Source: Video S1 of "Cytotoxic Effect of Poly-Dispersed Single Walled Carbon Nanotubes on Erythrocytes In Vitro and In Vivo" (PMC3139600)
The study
The authors examine how single-walled carbon nanotubes interact with mouse erythrocytes, in culture and in living mice. They compare untreated nanotubes, which clump in water, with acid-functionalized ones (AF-SWCNTs), which carry negatively charged groups and disperse in water and buffers.

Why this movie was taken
It is a direct time-lapse view accompanying the in vitro experiments. Erythrocytes from Swiss mice were suspended in RPMI with 1% fetal bovine serum and 75 µg/ml AF-SWCNTs in a 35 mm culture dish, on a live-cell imaging microscope (Nikon Eclipse Ti) at 37°C in 5% CO2. Cells were allowed to settle for 30 min before recording started. It is a single panel that looks like transmitted light; no fluorescent marker or stain is described for it. The round cells are erythrocytes; the paper does not identify the dark irregular material in the field. No untreated control is shown. The file has 464 frames; the frame interval, total duration and scale are not given, and no clock is printed.

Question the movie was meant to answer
What, if anything, happens over time to individual erythrocytes kept with AF-SWCNTs, and is it the same and simultaneous across the field?

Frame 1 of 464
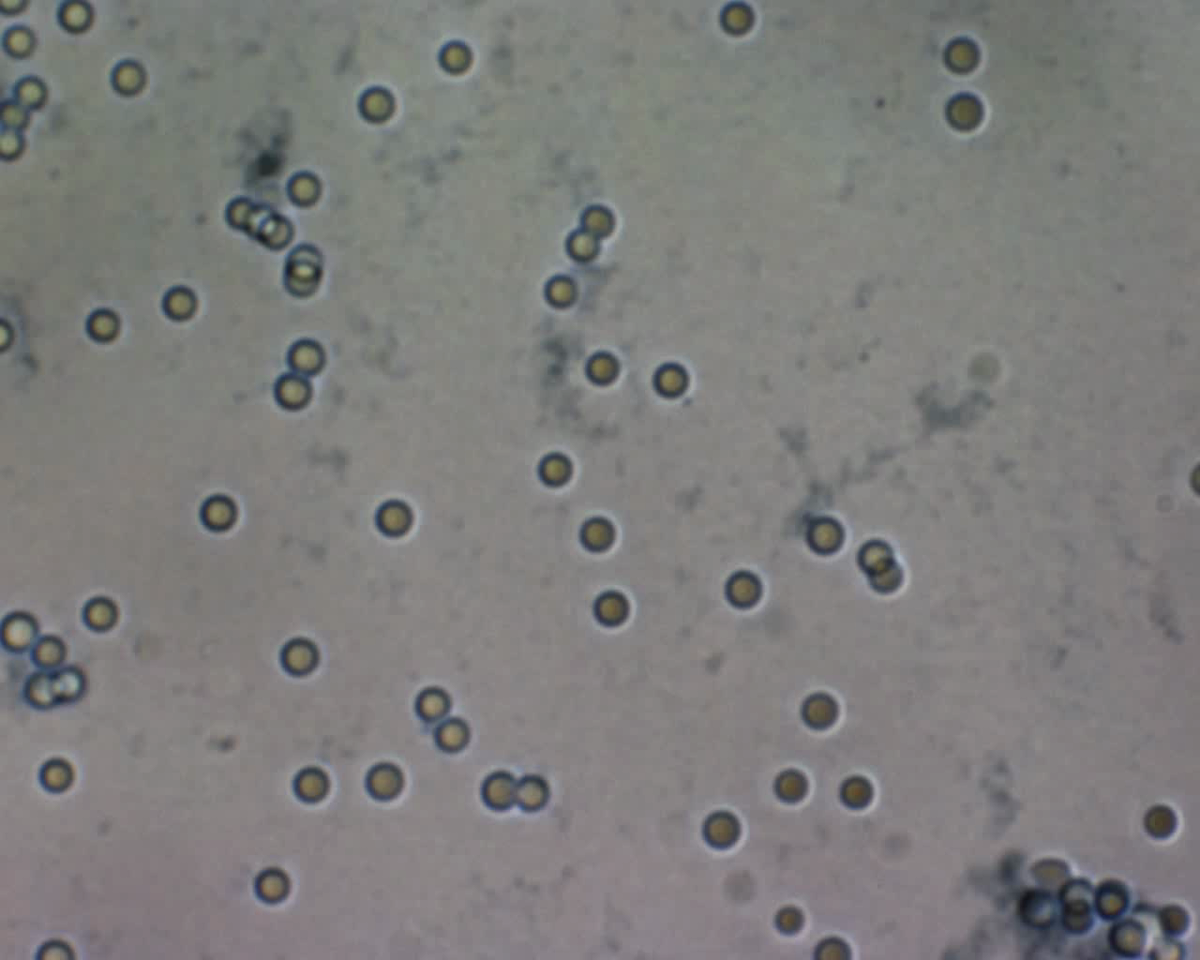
Mouse erythrocytes have no nucleus or organelles, so each is essentially a bag of concentrated haemoglobin enclosed by a lipid bilayer and braced from beneath by a spectrin-actin skeleton. Because the cell cannot make new proteins, it depends on an intact membrane and on ATP-driven ion pumps to offset the osmotic pull of its haemoglobin. If the membrane becomes leaky, salt and water enter, the cell swells and haemoglobin can escape, leaving a pale ghost. The experiment tests whether AF-SWCNTs disturb this balance, and whether all cells respond together.

Most cells still hold their haemoglobin: without any stain, they have tinted, dense interiors and sharp, refractile edges. They look smooth and round with no obvious central dimple, so some may already be rounded up, although focus can hide a biconcave shape. Many lie singly, while others touch or overlap in pairs and small groups. A few faint, rimless discs could be ghosts that lysed during the 30 min settling period, or cells out of focus. The dark, irregular material is probably clumped nanotubes; several cells lie against it, most clearly in the crowded cluster at the lower right, but contact alone does not show binding or damage.

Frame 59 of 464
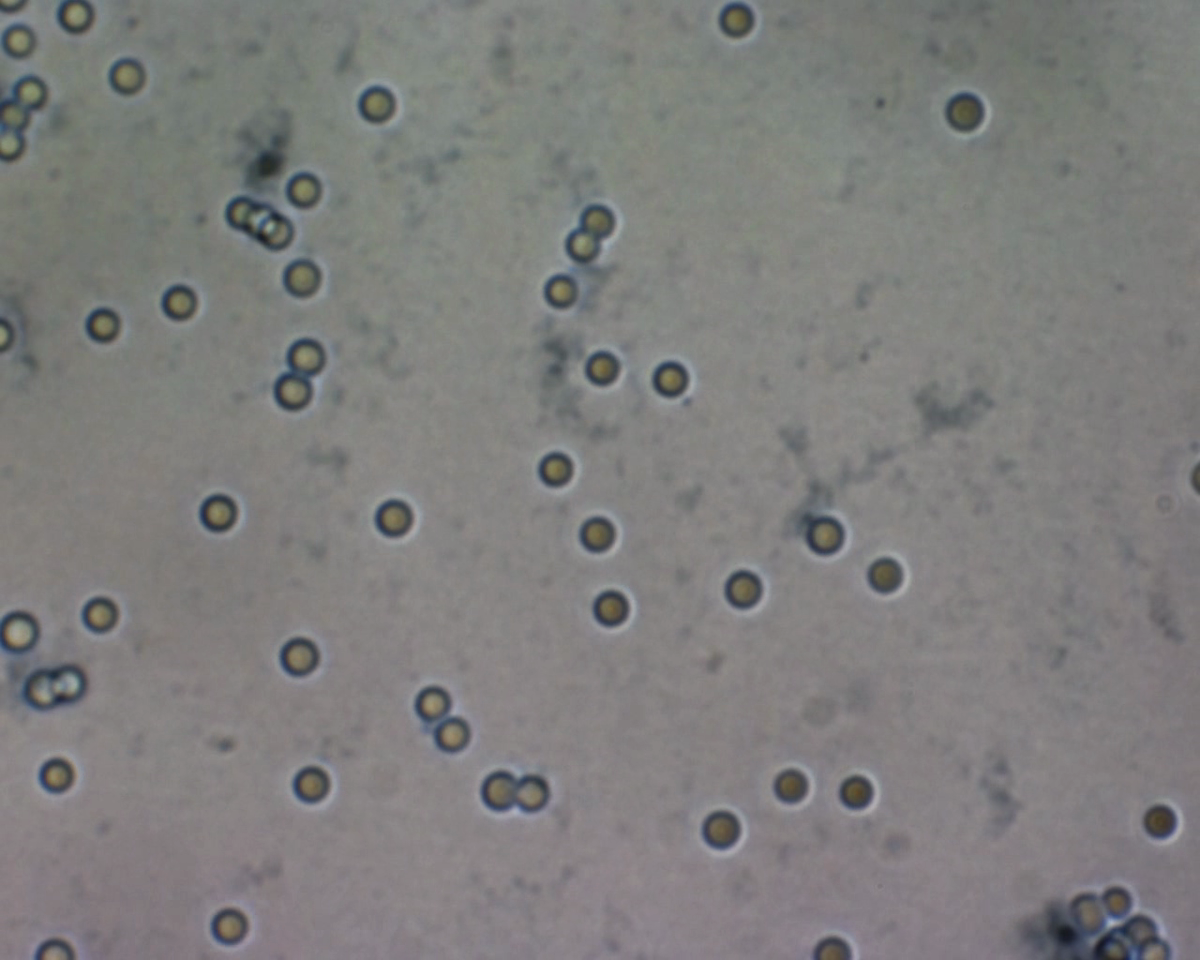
Individual erythrocytes are now lysing one by one rather than together. The clearest case is the lone cell above the closely spaced pair at lower right: it stays dense and sharp-rimmed at first, then pales abruptly and remains in place as a faint disc that keeps fading. One member of the overlapping pair nearby also collapses to a faint outline and disappears, while its partner stays intact. Sharp neighbours argue against defocus, so haemoglobin has probably escaped through a failed membrane, leaving a ghost that barely refracts light. This makes lysis the better explanation for at least some of the pale discs noted at the start.

Each cell holds its contents until a threshold, then loses them within a few frames, without obvious prior swelling. Cell age or accumulated membrane damage may set the timing. Visible clumps do not clearly do so: the lone cell touched none, and one lying against a clump survives. However, a lone cell left of centre near the bottom leaves dark specks where it sat, so contact can be hidden. Dispersed nanotubes would be unresolved, and without a control their role remains unproven.

Not every absence is lysis. The crowded lower-right cluster slides toward the field edge together with its dark clump, some of its cells flattened against one another, so these cells are probably stuck to each other and to the clump.

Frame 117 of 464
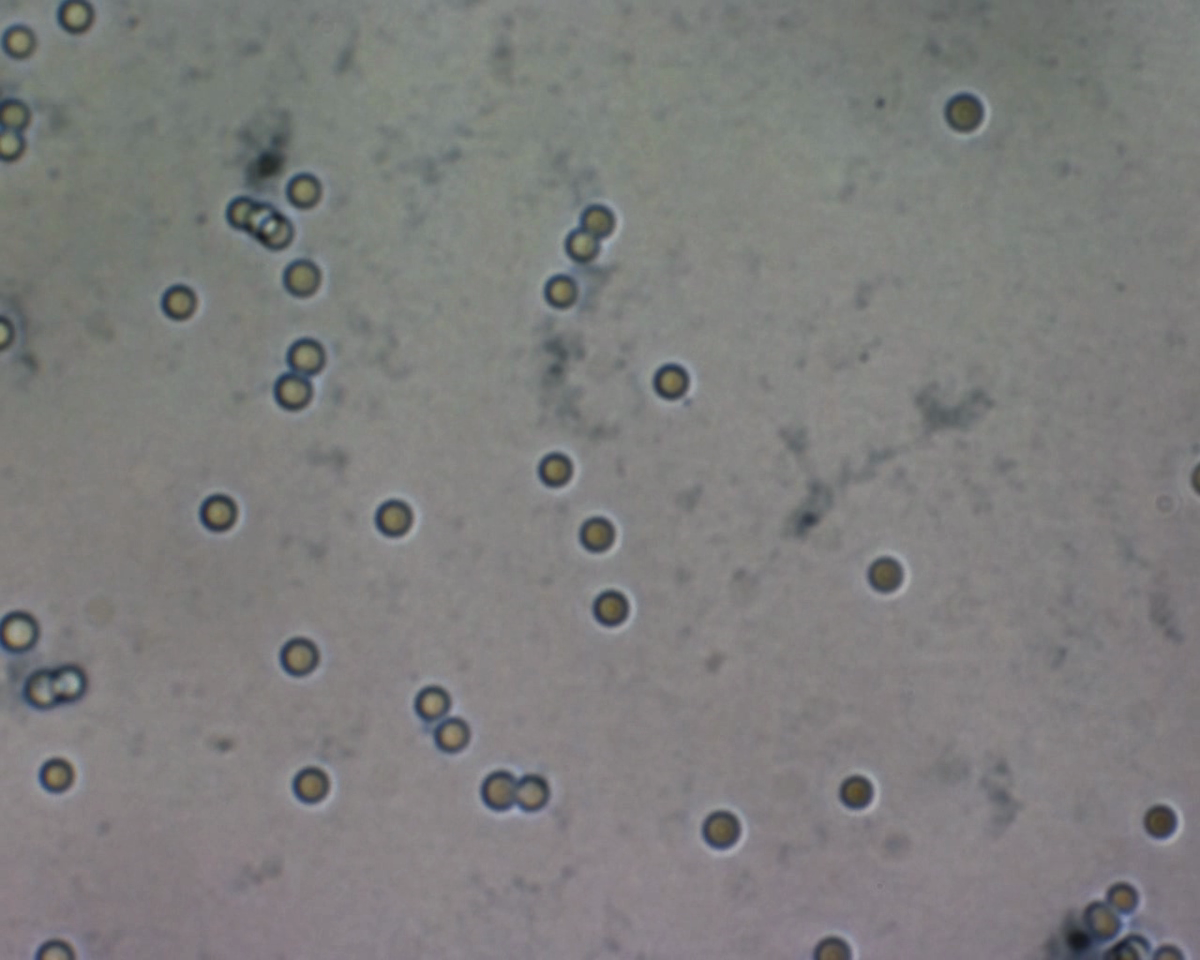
Lysis continues as scattered single-cell failures: roughly ten erythrocytes have gone from view, at least six leaving a fading ghost where they sat. Near the centre right, one of the lower pair fails first, then a lone cell about 12 frames later and the cell pressed against the clump about 14 frames after that, while their close neighbours stay dense. My earlier example of a clump-touching survivor therefore only lysed later; contact neither triggered early failure nor protected it, and the clump remains.

Each collapse is a single event. The clump-bound cell and one at the left edge keep full contrast until the collapse, then their refractile rim and haemoglobin tint begin falling within about a frame of each other and halve within a few frames. The pale, still-tinted disc is the early part of that loss rather than a separate leaky phase. Ghosts begin near the parent cell's size, then fade over some ten frames or more, probably as residual haemoglobin escapes. Isolated cells grow by little more than 1% in radius at most beforehand. That still fits osmotic lysis: if these cells are already spherical they have little spare membrane, and a red-cell membrane tolerates only about 3% extra area (PMC10097772). Direct membrane damage by unresolved nanotubes remains possible.

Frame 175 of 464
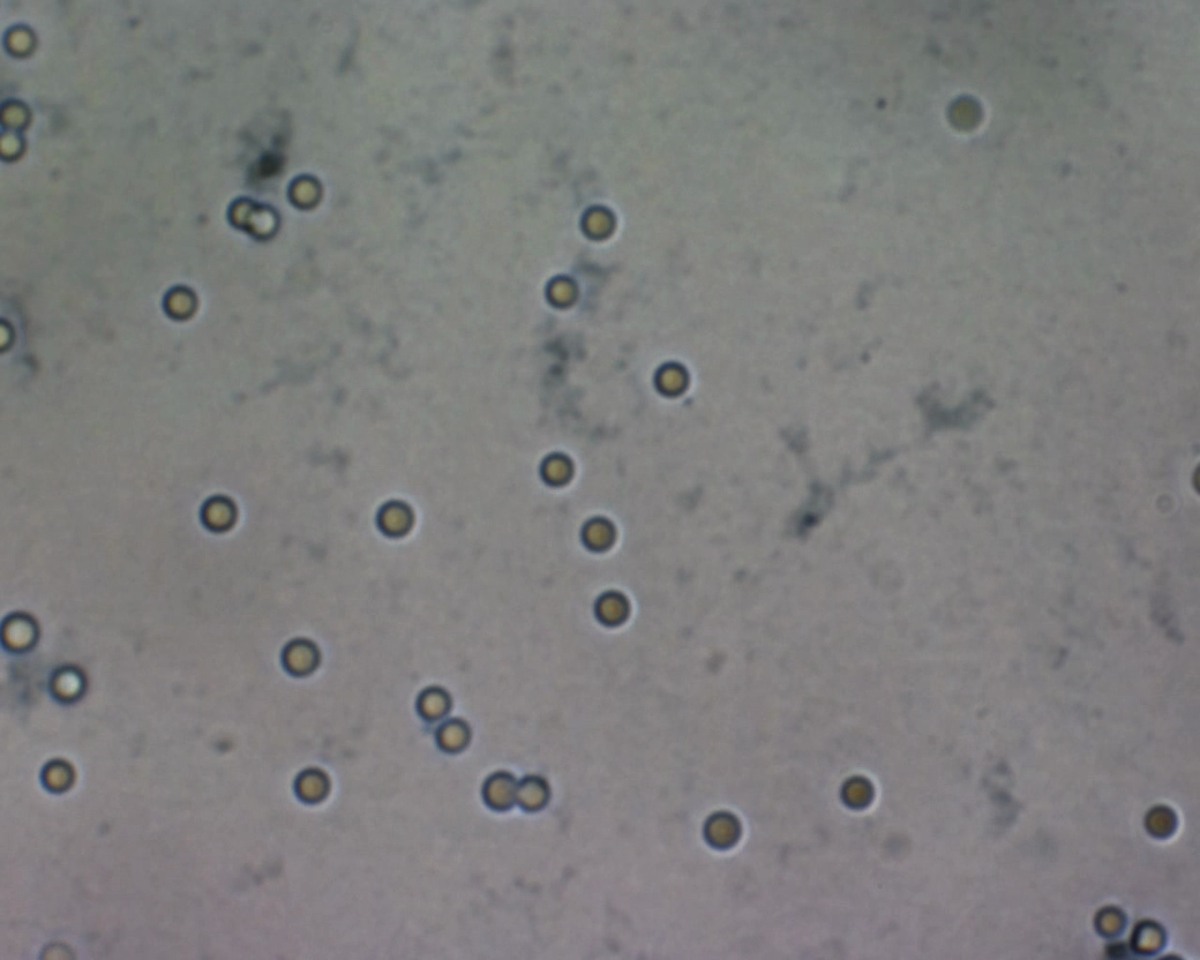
Erythrocytes keep lysing one at a time, and about ten more have lost their haemoglobin or vanished while most of the rest look unchanged. In the left-hand column of three, the lowest cell collapses first, then its touching partner some 24 frames later, then the cell above. Spreading damage, perhaps from released haem, is possible, but both touching pairs at lower centre survive and isolated cells also fail, so independent thresholds remain the simpler explanation.

The column's cells and the lone upper-right cell repeat the one-step collapse: each keeps its rim until it fails, then becomes a smooth tinted disc as haemoglobin thins out and the cell's refractive index approaches the medium's. The upper-right cell is caught only a frame or two into this loss, which is why it still looks tinted.

As the column's pair and one cell of the lower-left pair disappear, dark strands become visible where they sat. Nanotube material was probably hidden beneath or stuck to these cells, so visible contact is an unreliable guide to which cells touched clumps. Contact still does not prove cause.

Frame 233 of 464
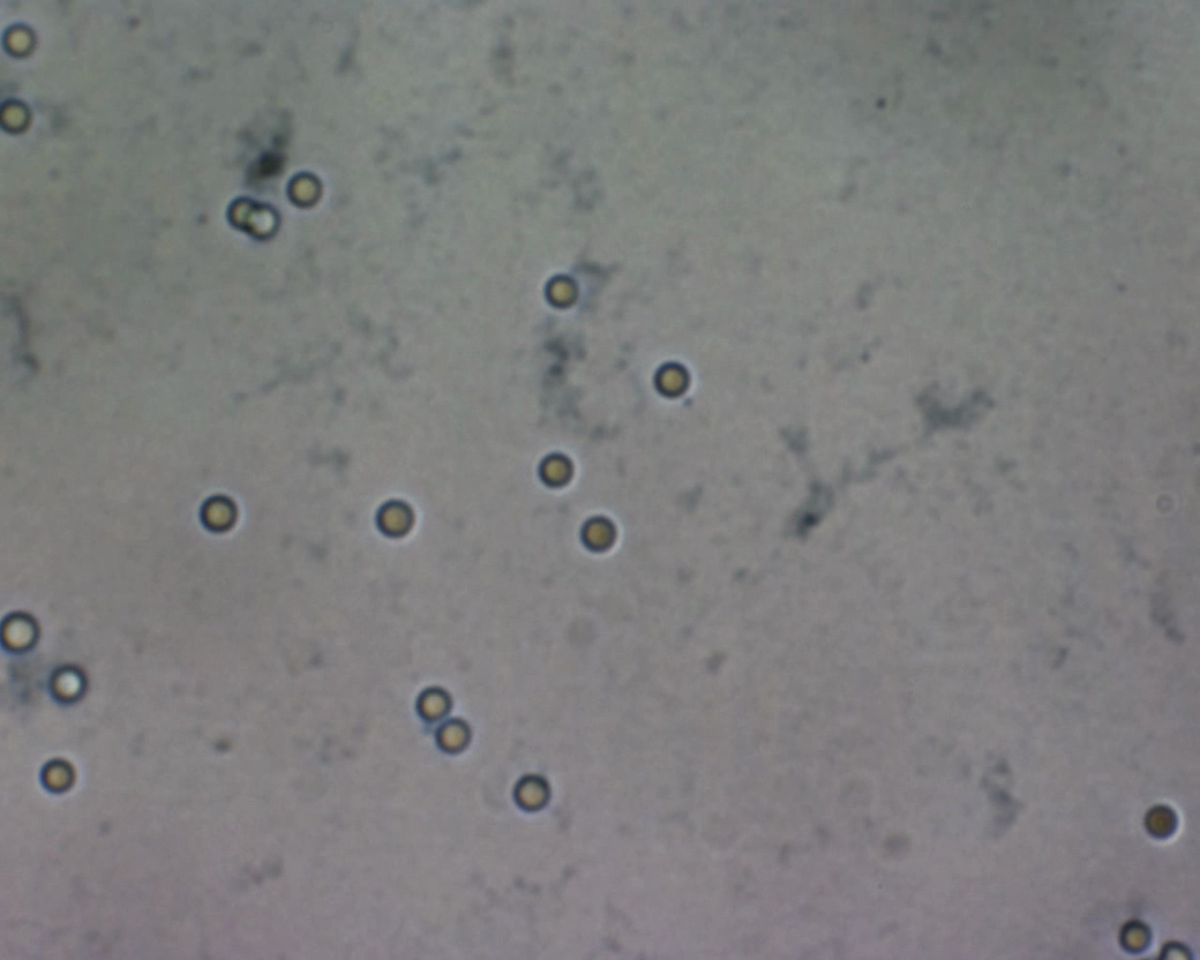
Lysis continues cell by cell, but unevenly: about a dozen erythrocytes, over a third of those left, go in the first half of this interval, then losses among settled cells nearly stop. With so few cells, the lull could be chance, or the weakest cells may already be gone.

One member of the right-hand touching pair at lower centre fails, leaving a ghost, while its partner stays dense through the rest of the interval. That weakens the idea that released haem quickly kills neighbours. The lone cell below and to the right again becomes a tinted, rimless disc at the moment of collapse and then fades.

During the lull a dense cell drifts in at the left, loses its rim within about three frames of entering, passes a settled cell and is carried on as a fading ghost. Lysis therefore does not need settling or attachment. Having spent so little time in view, this cell also makes damage by light within the field alone a weaker explanation, though the illuminated area may be larger than the field.

Most of the lost cells had no visible clump contact, whereas the trio beside the dark aggregate survives, so clump contact still fails to predict lysis. The remaining lower-right cells shift together with their clump, probably adherent.

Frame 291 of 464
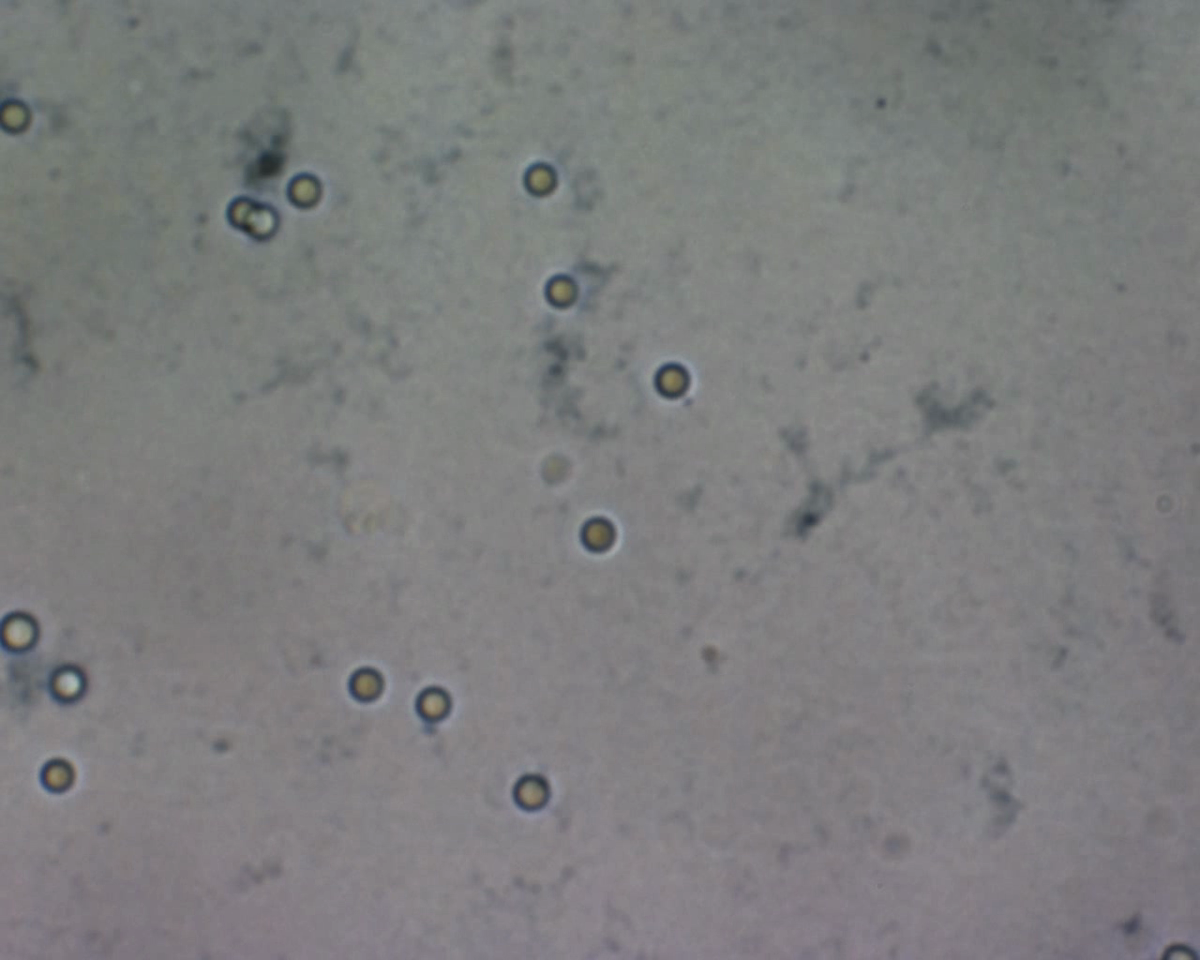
Erythrocytes are still losing haemoglobin one by one. Seven of the twenty visible have gone, spread across the interval, so last interval's lull was probably chance rather than a sign that the weakest cells had been used up. The two lone left-centre cells fail in turn, about 12 frames apart: the right one becomes a ghost first, then the left one. The dark cell near the right edge follows, and a cell at the centre is a pale ghost at the end. In each, rim and tint start to go within a frame or two, then the disc fades. At lower centre one touching partner disappears while the other stays dense, again arguing against rapid spread of damage.

The lower-right cell that had shifted with the clump also lyses, and nanotube-like material appears where it sat, so it had been hiding contact, yet the trio beside the large aggregate survives.

Two intact cells drift in from the left while residents and ghosts stay put, suggesting these adhere to the dish or to deposited material. Newcomers make cell counts understate losses. The top-left cell lyses where it sits: it turns into a pale tinted disc that fades over a few frames.

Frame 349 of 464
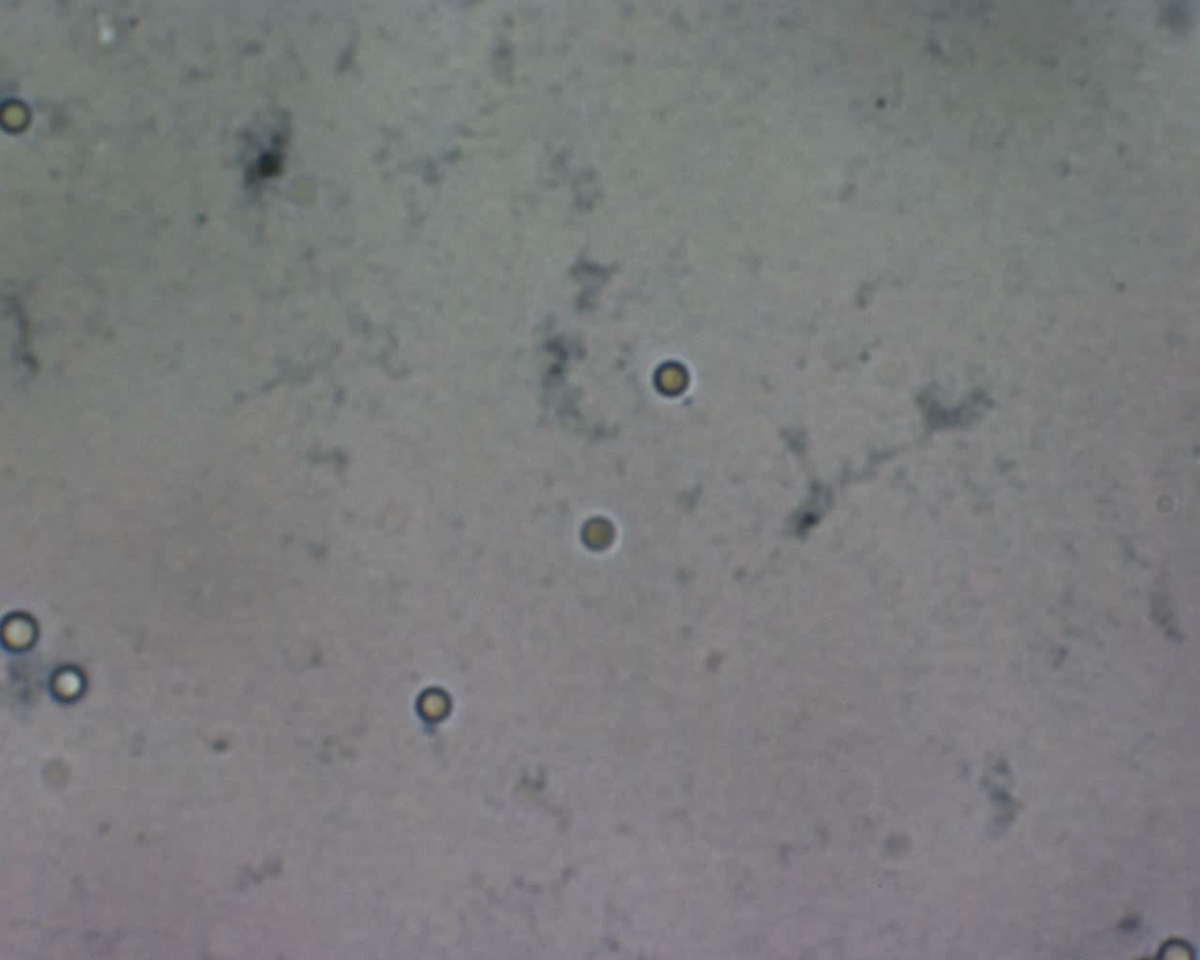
Haemolysis now reaches cells that had held out until late. A cell beside dark material near the upper centre goes first, then the trio beside the large aggregate fails one by one: one member of the overlapping pair, its partner about ten frames later and, roughly 30 frames after that, the third cell, which leaves a ghost. My use of this trio as evidence against clump-linked damage therefore only showed delay.

Resident losses pause mid-interval, then bunch at the end. The third trio cell and the lone lower-left cell become ghosts at the same time, the lower-centre cell disappears to expose nanotube-like material, and the central cell is caught tinted but rimless just as its collapse begins. These cells are far apart, so contact spread is unlikely; similar accumulated damage or chance could explain the timing.

One of the cells that drifted in from the left brushes past a dense lower-centre cell, which is unharmed, and travels on to the right. It then loses its rim in transit and continues as a fading ghost of about its own size, much as settled cells do. This is a second drifting cell to lyse, so firm attachment is not required. Six cells remain dense, so tolerance still varies widely.

